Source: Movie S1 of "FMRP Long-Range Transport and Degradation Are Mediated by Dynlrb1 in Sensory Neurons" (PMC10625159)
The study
The authors use cultured dorsal root ganglion (DRG) sensory neurons from adult mice to look for partners of Dynlrb1, a light chain of the dynein motor, and to study the RNA-binding protein FMRP.

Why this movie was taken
To film FMRP and acidic endolysosomal organelles together in living axons, with and without siRNA against Dynlrb1. Rows, top to bottom: untreated, siControl (non-targeting siRNA), siDynlrb1. Columns, left to right: LysoTracker Red (red; labelled "Lysotraker"), EGFP-FMRP expressed from a transfected plasmid (green), and the merge, where red and green overlap appears yellow; the merge also has a grey background image showing the neurites. Neurons were imaged at day 3 in culture on a confocal microscope (63x oil objective). Each series is 120 frames, 2.53 s apart, about 5 min; the file holds more frames than this, some repeated. No clock is printed. Scale bars 5 µm. The direction of the cell bodies is not marked.

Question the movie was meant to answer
How do FMRP and LysoTracker-positive carriers move in axons, do they move together or separately, and does siRNA against Dynlrb1 make any difference?

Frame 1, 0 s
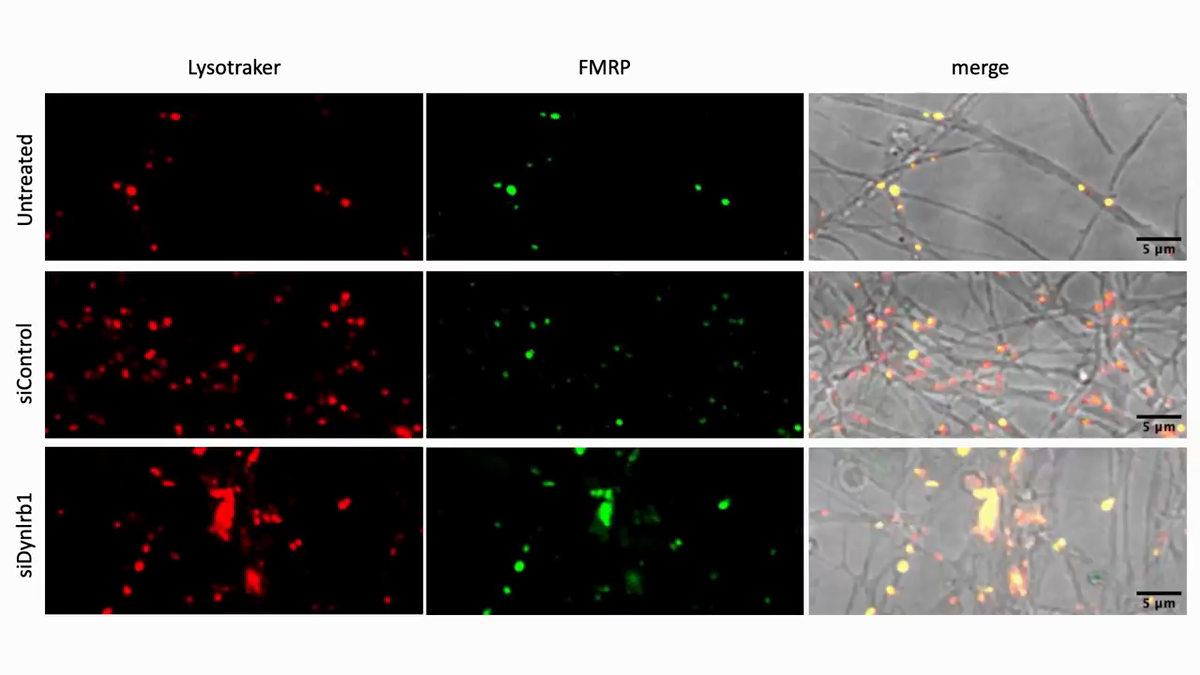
These are axons of adult sensory neurons, long processes that depend on microtubule motors. In axons generally, microtubule plus ends point toward the tip, so kinesins carry cargo outward and dynein carries it back to the cell body. Late endosomes and lysosomes use both, and LysoTracker marks them by accumulating in their acidic lumen. FMRP binds mRNAs and regulates their translation; other RNA granules are known to hitchhike on lysosomes, so FMRP might travel this way too. Depleting Dynlrb1, a dynein light chain, tests whether these carriers need it to move.

At the start, much of the punctate FMRP already coincides with acidic organelles. In the untreated axons most carriers are sparse and carry both signals, whereas the denser siControl network has many LysoTracker carriers with little FMRP, perhaps because only some neurons took up the plasmid. In siDynlrb1, double-positive puncta sit beside large, irregular double-positive masses. These could be cargo stalled in swollen axons, but also cell debris or degenerating neurites, and one field cannot decide. Because acid dims EGFP, FMRP probably sits on the organelles' cytosolic face, although signal bleed-through or autofluorescence could mimic overlap. Shared movement will be the stronger test of association.

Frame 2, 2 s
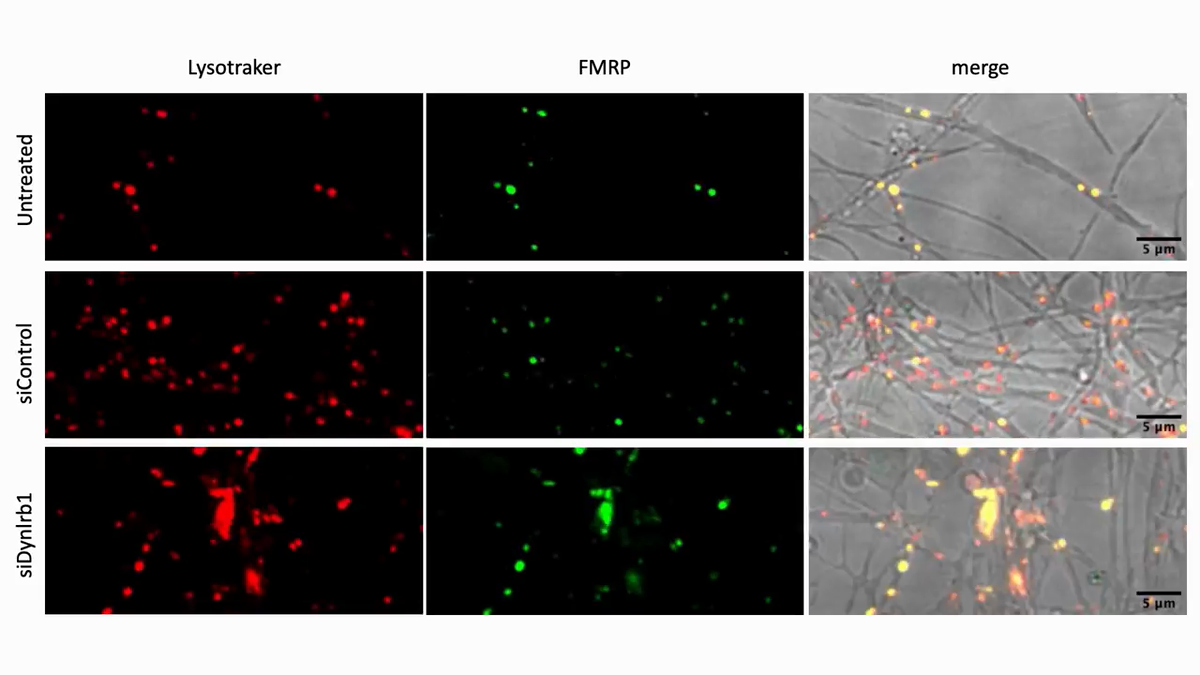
In the untreated axons, FMRP and acidic endolysosomes are being carried together by fast microtubule transport. Along the thick neurite, a double-positive pair and a separate double-positive carrier farther along advance in the same direction by roughly 1.5–2 µm, and both signals shift by matching amounts. That is about 0.6–0.8 µm/s, much too fast and directed for diffusion and within the range of motor-driven endolysosomes in other axons. This strengthens the case for physical association, although bleed-through would also travel with the carrier. Without knowing where the cell body lies, neither dynein nor kinesin can be assigned.

A neighbouring double-positive organelle stays put, so carrying FMRP does not by itself mean moving. In siControl, a bright double-positive carrier shifts by somewhat under 1 µm while most others hold position. In siDynlrb1, the puncta and masses show no clear displacement, consistent with impaired transport, but one interval cannot distinguish a block from a pause.

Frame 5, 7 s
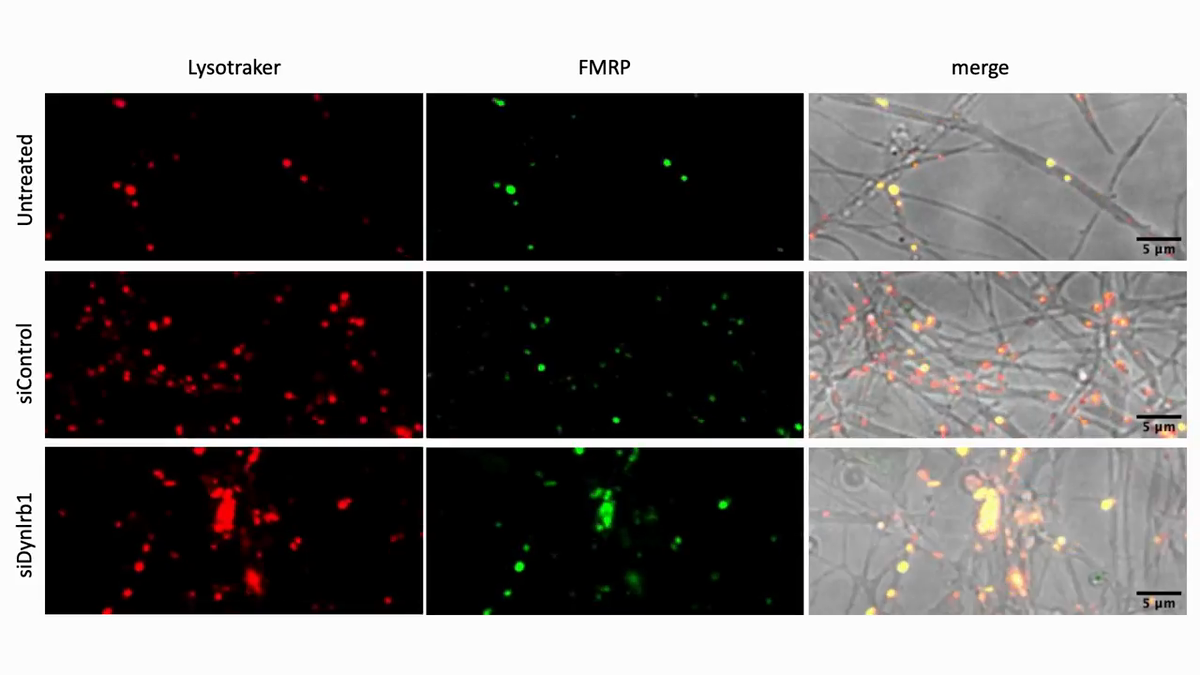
FMRP-bearing endolysosomes in the untreated axons are running independently along a shared track. On the thick neurite, the two neighbouring double-positive carriers close to well under 1 µm by 5 s and then separate to about 2.5 µm. The brighter one, which trailed, now appears to lead, so it probably overtook its partner, covering about 6 µm in 5 s (about 1.2 µm/s) against roughly 2 µm. Each presumably has its own set of engaged motors. The carriers farther along advance about 3 and 5 µm, ending as one elongated spot; whether they fused or merely overlap is unresolved. FMRP and LysoTracker stay together throughout, strengthening the case for co-transport.

In siControl, the bright FMRP carrier stays nearly still until 5 s, then steps about 1 µm, behaviour expected of stop-and-go motor transport. A LysoTracker carrier with weaker FMRP closes on it by nearly 4 µm, while most neighbours hold position.

In siDynlrb1, the prominent puncta stay in place and the masses change only slightly in outline, but a small double-positive punctum on a thin side neurite moves about 1 µm. Transport may be reduced there, not absent, and the many stationary siControl organelles make longer observation essential.

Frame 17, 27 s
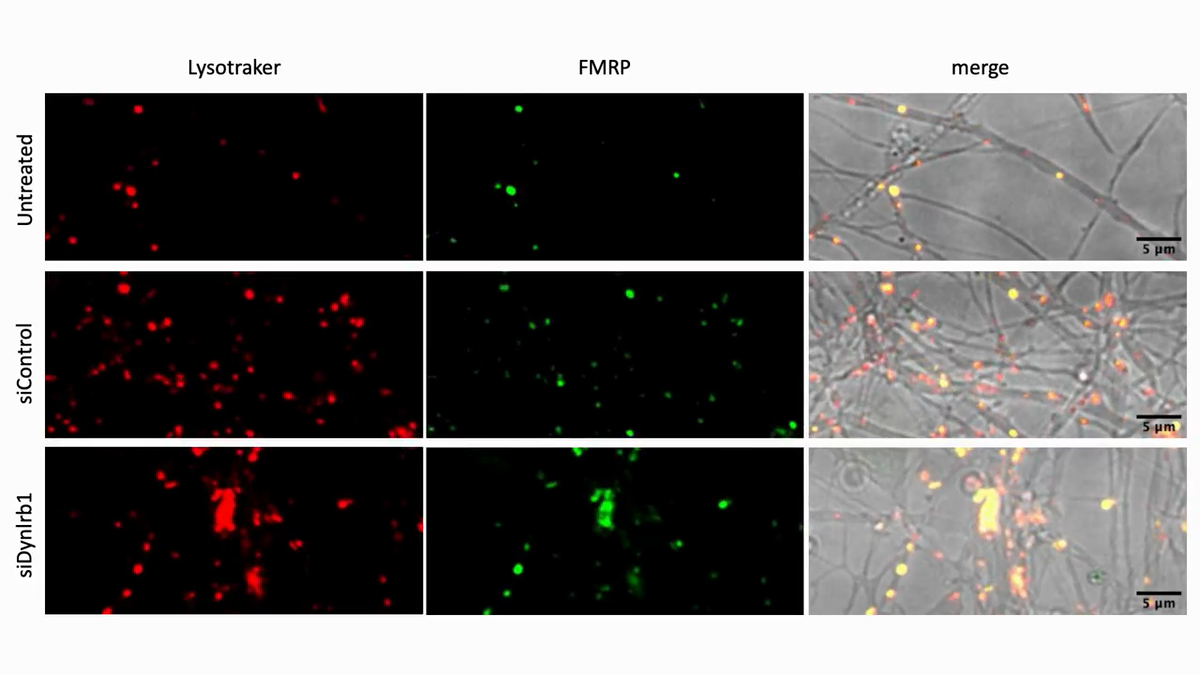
FMRP-bearing endolysosomes in the untreated axons now show two modes of transport on one neurite. The bright leader makes a sustained run of about 18 µm in 20 s (0.9 µm/s), faster until 17 s, then slower, and keeps both signals throughout. Its partner follows for only about 2 µm, reverses by roughly 1.5 µm after 17 s, then stalls. Such switching suggests that opposing motors work on the same organelle, probably kinesin and dynein, while FMRP stays attached. A fainter double-positive carrier enters along another neurite at about 0.3 µm/s.

In siControl, transport continues against a mostly stationary background: the bright FMRP carrier advances nearly 3 µm with a pause, another moves about 2 µm, and two double-positive organelles newly appear, one moving in from the field edge.

In siDynlrb1, the prominent double-positive puncta still hold position, but transport is not blocked everywhere. On the thin parallel neurites to one side, a small double-positive punctum creeps almost 2 µm and then pauses, and after 25 s a brighter double-positive carrier sets off from beside a stationary one, covering about 2.5 µm in one step. Some motors therefore still engage after this siRNA, whether through incomplete knockdown or through kinesin.

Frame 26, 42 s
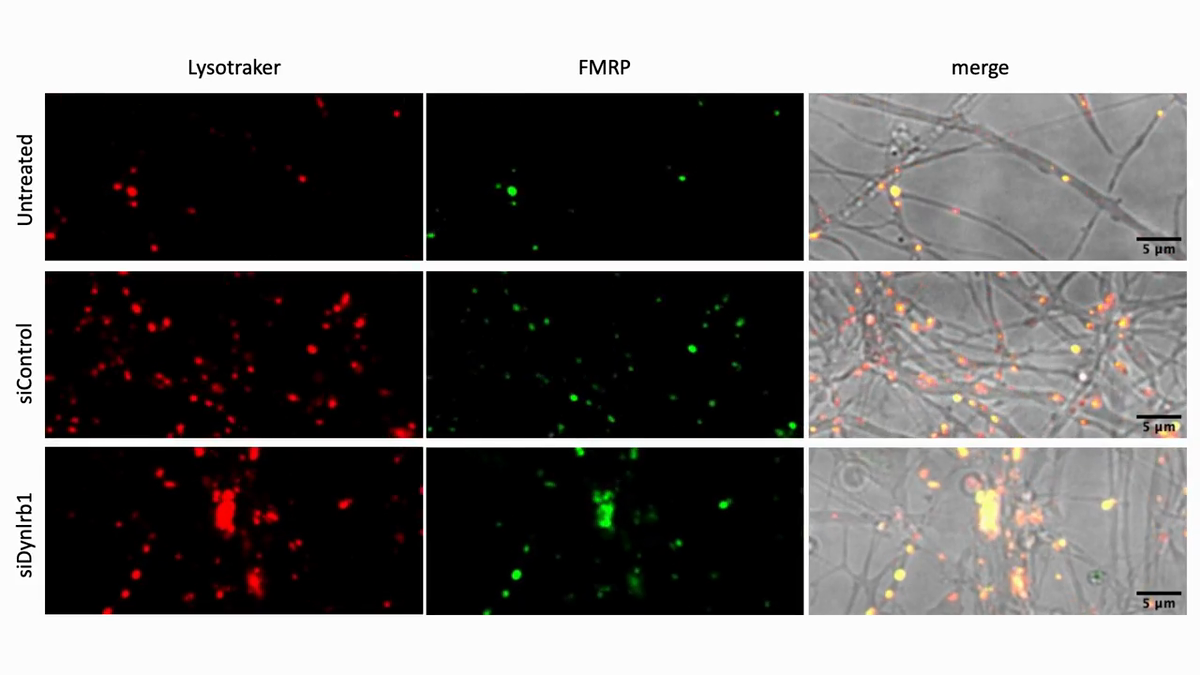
FMRP-bearing endolysosomes are switching between fast runs and pauses. In the untreated axons, the leader on the thick neurite pauses briefly at about 30–33 s, then resumes for about 6 µm in 8 s, at up to 1 µm/s, and leaves the field with both signals. Its stalled partner creeps about 1 µm the opposite way, so its motors are probably nearly balanced. Another double-positive carrier enters a different neurite at 37 s. A LysoTracker carrier with only faint FMRP runs at about 2 µm/s, so a heavy FMRP load is not needed for rapid movement.

In siControl, the bright FMRP carrier that came in from the field edge runs about 10 µm in 10 s without stopping, at up to 1.5 µm/s, and halts at 38 s. Two other double-positive carriers advance 2–3 µm. The non-targeting siRNA therefore leaves fast co-transport possible.

In siDynlrb1, the brightest puncta stay put, yet a smaller double-positive carrier runs about 14 µm along a thin neurite at a steady 0.9 µm/s, as fast as many control runs. The paused punctum beside its path then starts in the same direction, one carrier at the field edge advances about 4 µm, and another approaches along a different neurite by nearly 4 µm. Long runs are rarer here, not abolished, and FMRP still travels with them.

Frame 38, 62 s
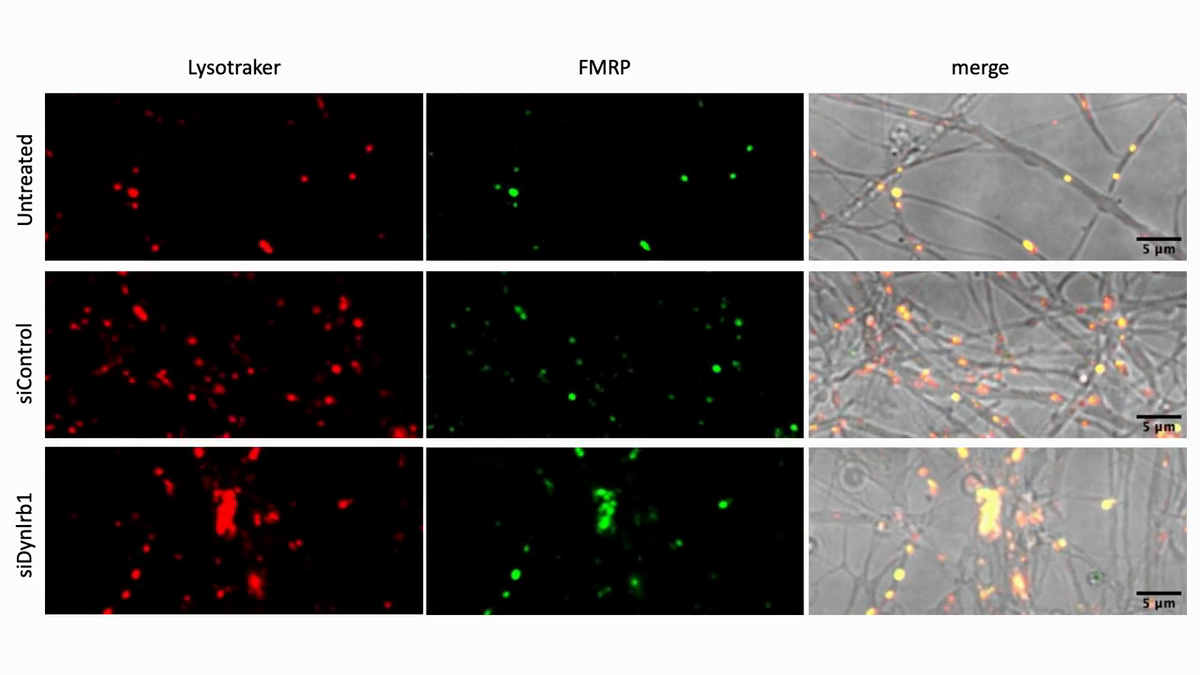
FMRP-bearing endolysosomes in the untreated axons now follow one another along a shared path. The double-positive carrier that entered at 37 s advances almost 9 µm in uneven steps (mean about 0.4 µm/s). A second enters behind it by 59 s, runs nearly 5 µm in about 3 s and closes the gap, so speed probably reflects motors engaged on each organelle. A large, elongated double-positive carrier, or two touching, appears near the field edge at 62 s. The old partner on the thick neurite stays stalled.

In siControl, the bright FMRP carrier resumes slowly, covering about 3.5 µm. Two neighbouring double-positive organelles depart in opposite directions: one travels about 3 µm and stops, the other reaches a third by 59 s, forming an elongated spot, either contact or fusion. Transport here is therefore bidirectional.

In siDynlrb1, a few carriers keep moving while the prominent puncta stay fixed. The punctum that had been paused climbs another 4 µm by 51 s and stops near the field edge; another double-positive carrier reverses at about 46 s and retreats nearly 5 µm along the path it came by. Reversal implies that motors of both directions can still act on it. After a full minute most puncta have not moved, so reduced motility is likely, although these neurites could also be unhealthy.

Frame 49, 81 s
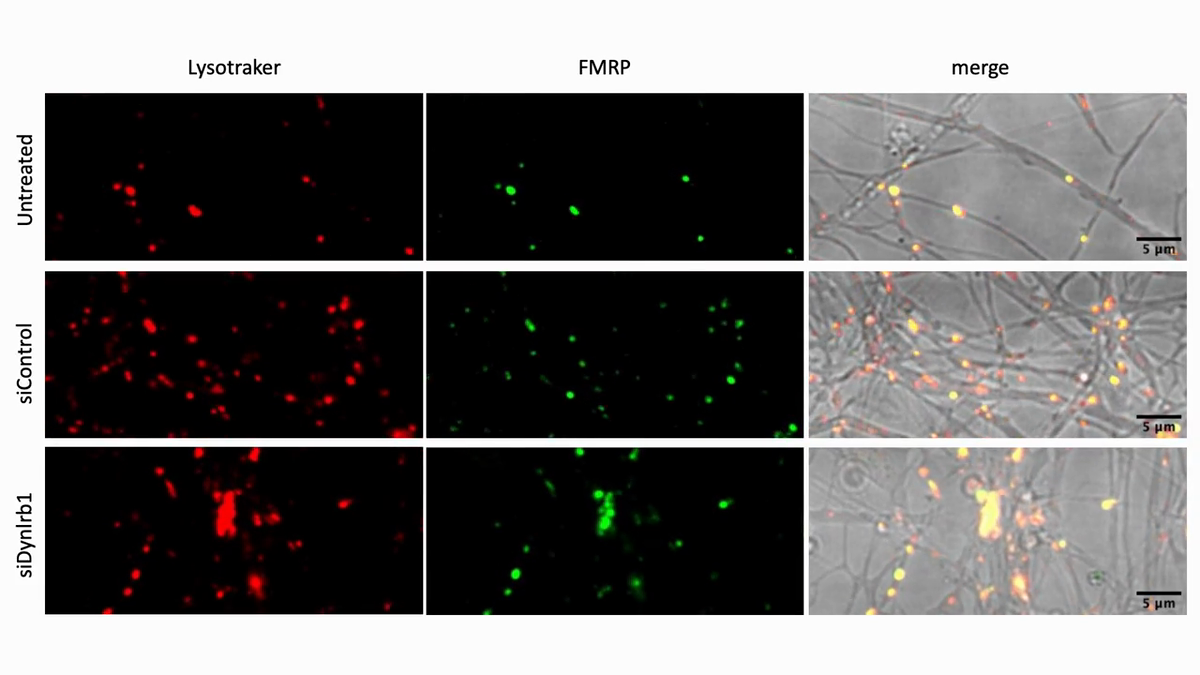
FMRP-bearing endolysosomes in the untreated axons are separating and regrouping as they travel, as expected if each has its own motors. The two following carriers close to about 1 µm at 66 s. The leading spot then sprints roughly 4.5 µm in 2.5 s (1.8 µm/s) and leaves the field, while the other continues unevenly and halts by about 78 s. The large elongated carrier advances about 9 µm, slowly until 74 s and then faster. At 71–76 s a smaller organelle, with weaker but visible FMRP, trails up to 2.4 µm behind it, then the elongated form returns. This favours two organelles in contact over one fused compartment, though re-contact happened between frames. A dim LysoTracker carrier without visible FMRP also runs along the thick neurite.

In siControl, the bright FMRP carrier pauses until about 74 s, then steps roughly 1 µm. An elongated double-positive carrier moves about 1 µm after 77 s.

In siDynlrb1, the small carrier that had reversed leaves at the field edge by about 66 s, and no further long run is evident. The main double-positive puncta are still fixed, extending the mobility contrast without showing its cause.

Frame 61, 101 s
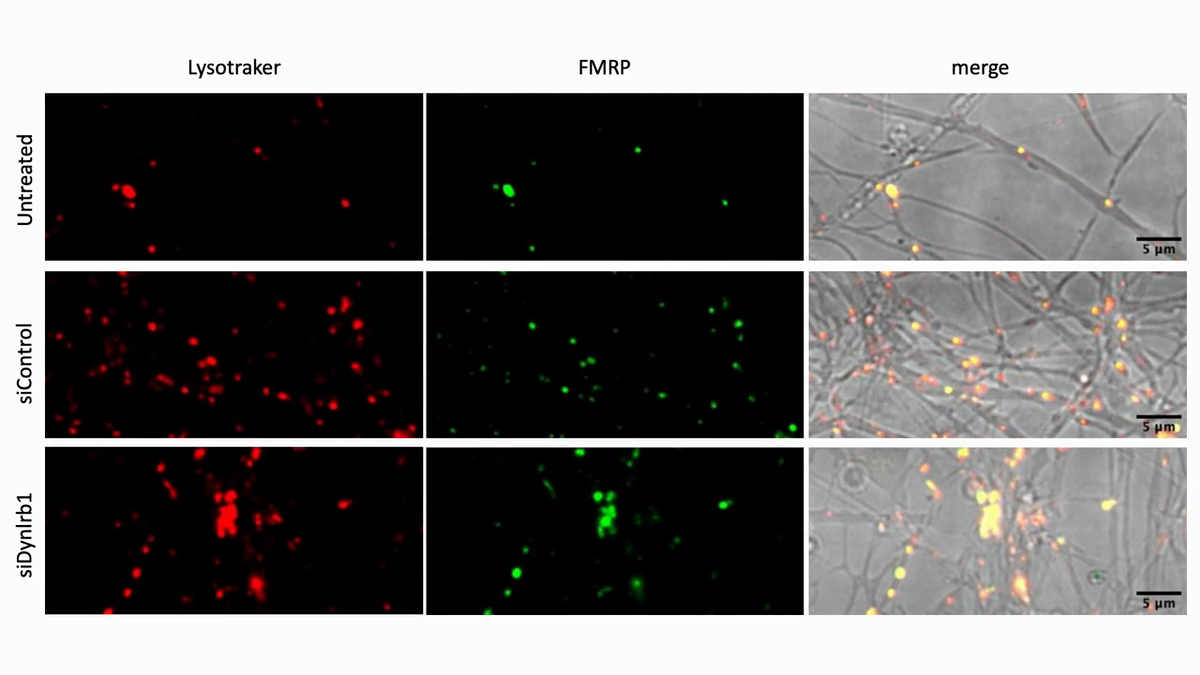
FMRP-bearing endolysosomes in both control conditions are meeting and, in siControl, parting again. In the untreated axons, the large elongated carrier runs nearly 8 µm in 10 s (about 0.8 µm/s), stops against a stationary double-positive organelle and stays there as one enlarged spot. Docking, fusion or simple overlap could explain this. On the thick neurite, the long-stalled carrier, probably the old partner, resumes at about 0.3 µm/s. Another double-positive carrier follows it, nearly pauses at 86–96 s, then covers about 4 µm in 5 s, so its motors can re-engage quickly.

In siControl, an elongated double-positive carrier resolves into two by 98 s. One then advances almost 4 µm while the other backs up about 1 µm, both keeping FMRP. If this is the pair that met at 59 s, contact was likelier than fusion. The bright FMRP carrier elsewhere moves about 3 µm by 86 s.

In siDynlrb1, puncta within the large mass rearrange slightly, but the main axonal puncta remain fixed. Only local movement is visible there in this interval.

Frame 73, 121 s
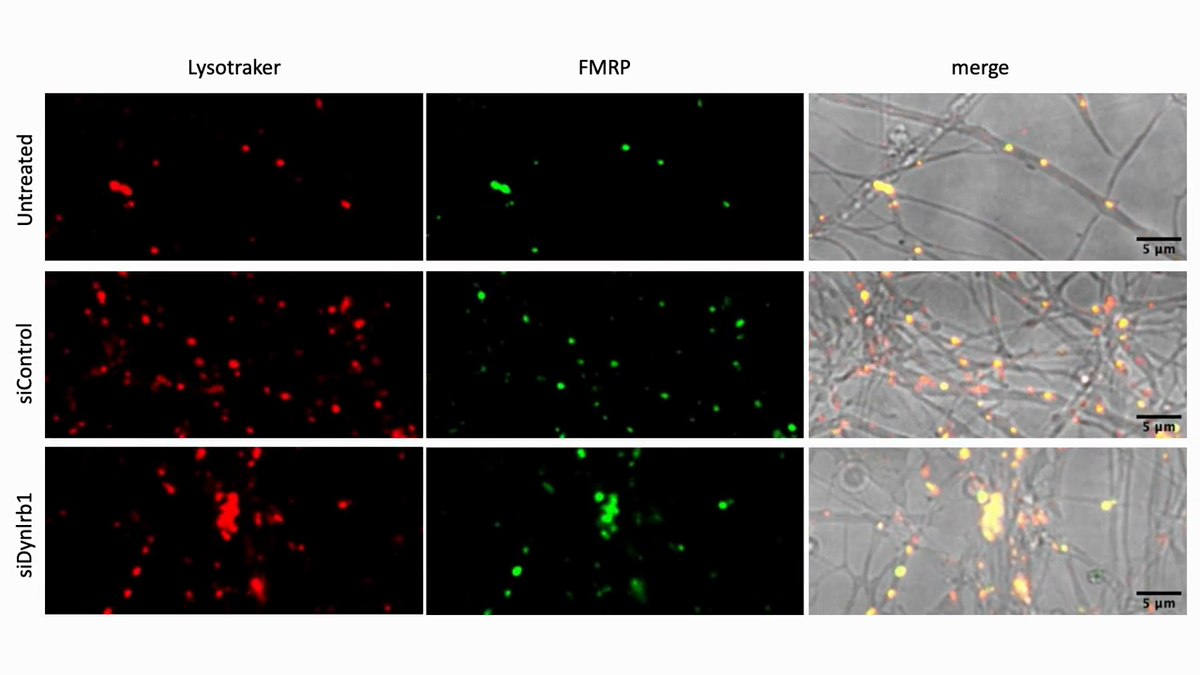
FMRP-bearing endolysosomes are travelling in series along the untreated thick neurite, each with its own timing. The carrier that moved up by 101 s hesitates until 104 s, runs about 8.5 µm at up to 1 µm/s and nearly stops after 116 s, some 4 µm behind the slower one, which advances only about 1 µm. Another double-positive carrier enters at 111 s and accelerates to about 1.3 µm/s, so the spot now where the first one stood is a newcomer. The shared direction suggests one motor type dominates these runs, but it cannot be named. The enlarged docked spot stretches toward its small neighbour from 108 s, which favours organelles in contact over one fused compartment, though tubulation is possible.

In siControl, one of two adjacent double-positive carriers moves about 2.5 µm away and stops; another enters by 118 s and covers roughly 3.5 µm by 121 s.

In siDynlrb1, the main puncta remain fixed after two minutes, so brief pausing is an increasingly poor explanation for them. A mostly LysoTracker organelle creeps 2–3 µm along a curved neurite at roughly 0.1–0.2 µm/s, much slower than the control runs.

